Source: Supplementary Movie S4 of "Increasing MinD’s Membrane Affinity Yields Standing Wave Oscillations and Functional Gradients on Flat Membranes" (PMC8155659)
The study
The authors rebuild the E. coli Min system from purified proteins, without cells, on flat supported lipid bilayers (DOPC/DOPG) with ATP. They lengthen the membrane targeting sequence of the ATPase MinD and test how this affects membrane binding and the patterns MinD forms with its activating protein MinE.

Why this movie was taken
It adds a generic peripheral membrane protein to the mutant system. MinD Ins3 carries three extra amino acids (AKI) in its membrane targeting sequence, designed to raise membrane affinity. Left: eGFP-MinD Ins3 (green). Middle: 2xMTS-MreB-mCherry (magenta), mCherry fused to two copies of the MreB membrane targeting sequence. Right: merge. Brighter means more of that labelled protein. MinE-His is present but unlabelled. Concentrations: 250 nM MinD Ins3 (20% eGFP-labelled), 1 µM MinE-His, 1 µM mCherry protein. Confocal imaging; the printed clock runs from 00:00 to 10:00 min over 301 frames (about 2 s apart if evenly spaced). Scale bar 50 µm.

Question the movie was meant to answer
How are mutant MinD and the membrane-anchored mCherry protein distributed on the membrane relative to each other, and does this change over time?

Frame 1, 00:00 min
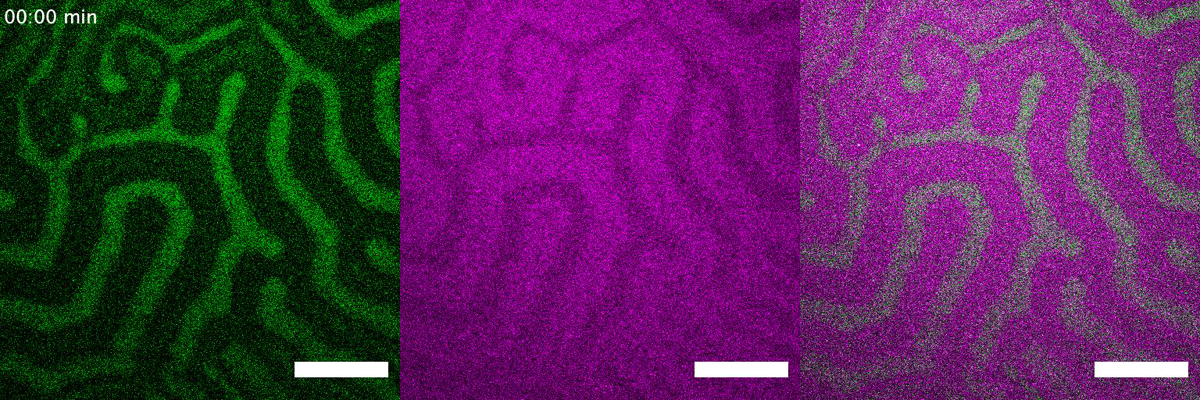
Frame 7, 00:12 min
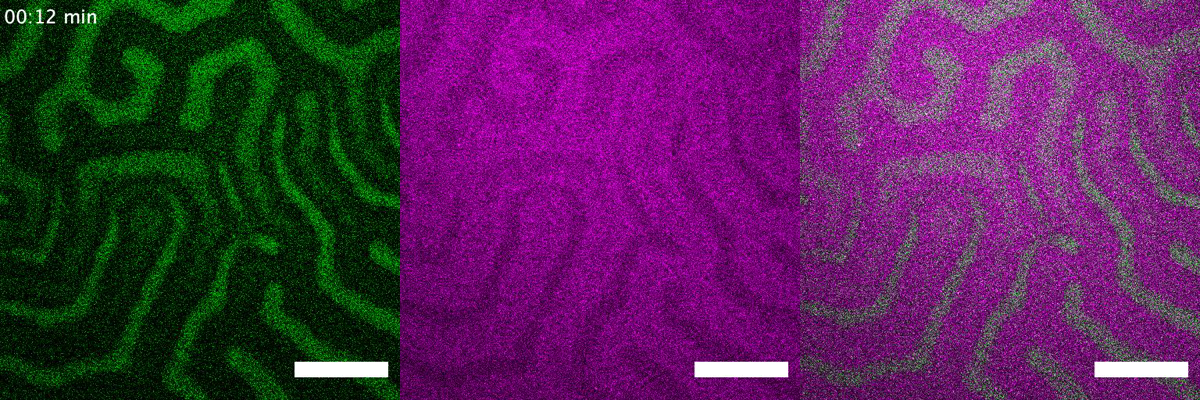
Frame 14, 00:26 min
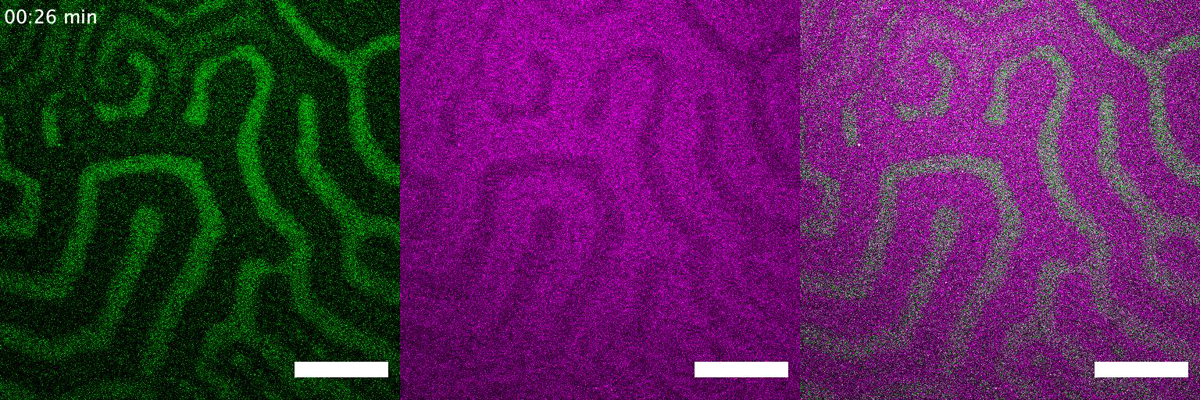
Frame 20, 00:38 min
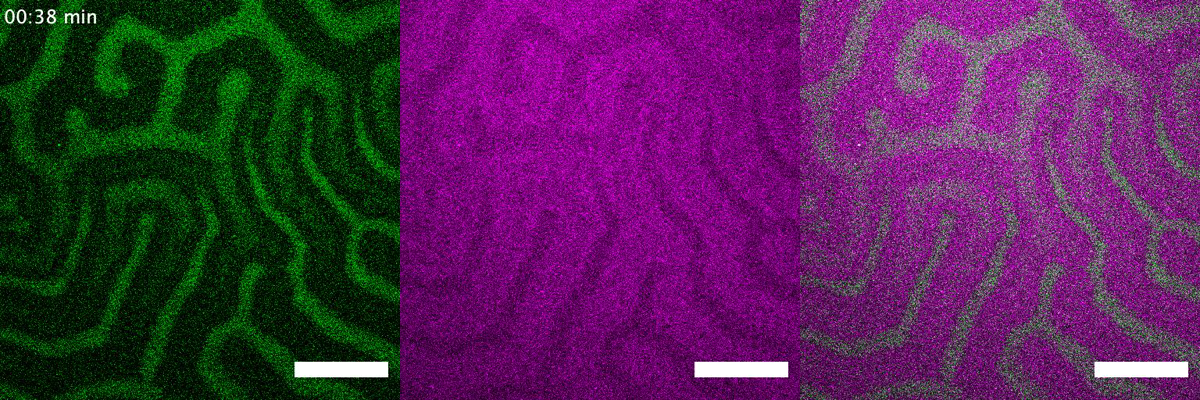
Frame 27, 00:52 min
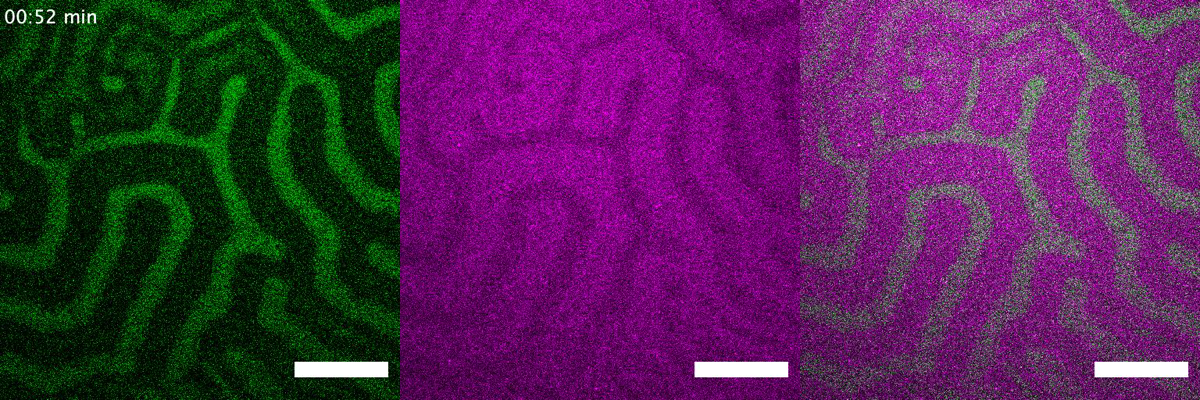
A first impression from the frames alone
MinD bands are lost asymmetrically, which may drive the creep of the layout. Each hook-crest episode in the kymograph fills across its width almost at once. It then tapers to a point that lies below its starting centre, and several later episodes look tilted toward the later-switching side. The flank nearer the early-switching region therefore seems to lose MinD first. Successive episodes also step in that direction, adding up to about 8 µm. Inference: earlier erosion of one flank moves the centre of each dying band, and the next negative copies that offset. The creep would then be a ratchet produced by the phase gradient, not bulk flow. The notes report the creep and propose a phase bias but do not link it to flank asymmetry within a cycle.

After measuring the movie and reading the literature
MinD bands drift together; lopsided loss unlikely the cause
In this one movie of a cell-free Min oscillation the striped layout slides slowly in nearly one direction, and on average its MinD bands do not lose one edge first, so lopsided loss is unlikely to drive the slide; the real cause was not tested.

First, what could not be tested. No movie has imposed flow, a tracer in solution or a reversed phase gradient, so the cause of the creep stays open. The test here is narrower: does lopsided MinD loss account for the creep in this movie?

At the hook crest the lopsided episode is real, in 11 of 11 episodes, and the crest creeps 7.6 µm over ten cycles. But the centre moves mainly while MinD arrives: about 1.5 px during filling and 0.3 px during loss in 24 samples. The arch appears at its outer side first and then thickens. The asymmetry is chiefly one of attachment order.

Across this field, the later-switching flank is lost later in 1102 of 2138 samples and 14 of 26 blocks, close to chance. The mean delay is 0.03 frames with an interval spanning zero. The method does see tilt, at the crest and in a synthetic tilted wave. Exceptions count against a general rule: bands on the steepest gradients are tilted, bent bands are lopsided, and in movies S3 and S1 the later flank is lost later on average. So the symmetry holds for this movie only.

The creep is nearly coherent. Specks stay put, 18 of 22 blocks move within 30° of one vector, and that vector predicts held-out blocks better than the local phase gradient in 22 of 26. Overall, creep is faster on steeper gradients (rho 0.25) and points to the late side in 22 of 22 blocks, as a ratchet would predict. Yet among 680 bands facing along the drift, steepness makes no difference (rho -0.002). Where the late side faces the other way, 183 of 262 bands move toward the early side; on steep gradients it is only 19 of 33, which does not decide. Creep is almost unrelated to tilt; the residual link could supply about a fifth of the crest's creep.

Field-wide gradient and drift lie 8° apart, so a global phase link and slow flow remain equally possible. The lower-left moves mainly rightward. S3 shows a weak link between asymmetry and late-side creep; S1 has asymmetry without creep. Neither shows a common vector.

The paper plots tapered and, at low MinD, tilted lenses but discusses no drift in the passages read. Flow-directed Min waves and shifting standing patterns are published. What is left is one modest drifting case; the erosion ratchet is not supported.

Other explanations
(a) Ratchet from asymmetric loss (0.12). For: with the drift vector fitted, creep keeps a small shift coefficient, 0.10 px per px (0.04-0.16); within-site rho 0.16 for shift and 0.07 for fall; S3 has asymmetric loss, late-side creep and rho 0.12; S1 has asymmetric loss. Against: at the crest this coefficient gives about 0.2 of 1.06 px/cycle; most tilt is in filling; mean loss asymmetry is near zero here; S1 has asymmetric loss without creep. Caveat: the fall part repeats at only rho 0.22, which weakens its null.

(b) Global phase bias or travelling component without erosion (about 0.44). For: creep toward the late side in 22 of 22 blocks; drift and gradient directions 8° apart; S3. Against: no dependence on local steepness at fixed facing; a synthetic standing wave with the observed gradient does not creep (0.01 px).

(c) Slow bulk flow or composition gradient (about 0.44). For: a nearly common, steady vector. Against: no tracer; the paper describes an unperturbed reservoir; the vector is absent in S1 and S3; drift is not rigid.

(d) Stage drift, repeated frames, measurement bias (<0.02). Specks fixed, no duplicates, imposed creeps of +1, -1, 0 recovered as 1.00, -0.99, 0.01.

(e) Poor constraint of motion along the bands in some blocks, especially lower-left: possible.

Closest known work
Nearest: PMC9883515 (passages opened): imposed bulk flow sets the propagation direction of Min waves, downstream or upstream by E:D ratio. Same: a directional bias of Min patterns on a bilayer. Differs: deliberate flow and travelling waves; no node drift of a standing wave or flank order in the passages read.
PMC8175580 (passages opened): standing wave chaos whose fronts continually shift high-density regions, and phase waves from phase gradients without lateral transport. Differs: chaotic shifts, no coherent creep.
PMC9177070 (passages opened): standing versus travelling mode selection in artificial cells.
PMC8155659 (source, opened): same field, no creep analysis.
PMC6158289 (search listing only, not opened): Min waves move membrane-attached proteins.
Left as new: only the measured slow, nearly coherent creep of a standing Min layout with no flow reported, in one movie.

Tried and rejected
Could not be run: imposed flow, passive solution tracer, a field with a reversed gradient. mCherry was not used as a tracer because MinD displaces it.
Stage drift rejected; no repeated frames.
Integer 2D registration agrees with down-right motion over most of the field but reached its ±9 px limit in late windows and differs lower-left, so it is only a rough check.
Synthetic controls: a deliberately travelling, tilted wave gave loss asymmetry 2.2 frames and shift 4.1 px with creep 0.08, so the method sees tilt, and tilt alone did not give creep. This is a kinematic test, not a Min model.
Block creep components do not follow block gradient components (rho -0.13, 0.05), but the field's gradient varies little in direction, so this is a weak test.
Noise as cause of the null: unlikely for total shift (repeat 0.60, creep 0.51); possible in part for the fall part (0.22).
'frac>0' in a check counts missing values as negative and is not used. S1 and S3 are patchy with broad period peaks, so they are weaker tests.

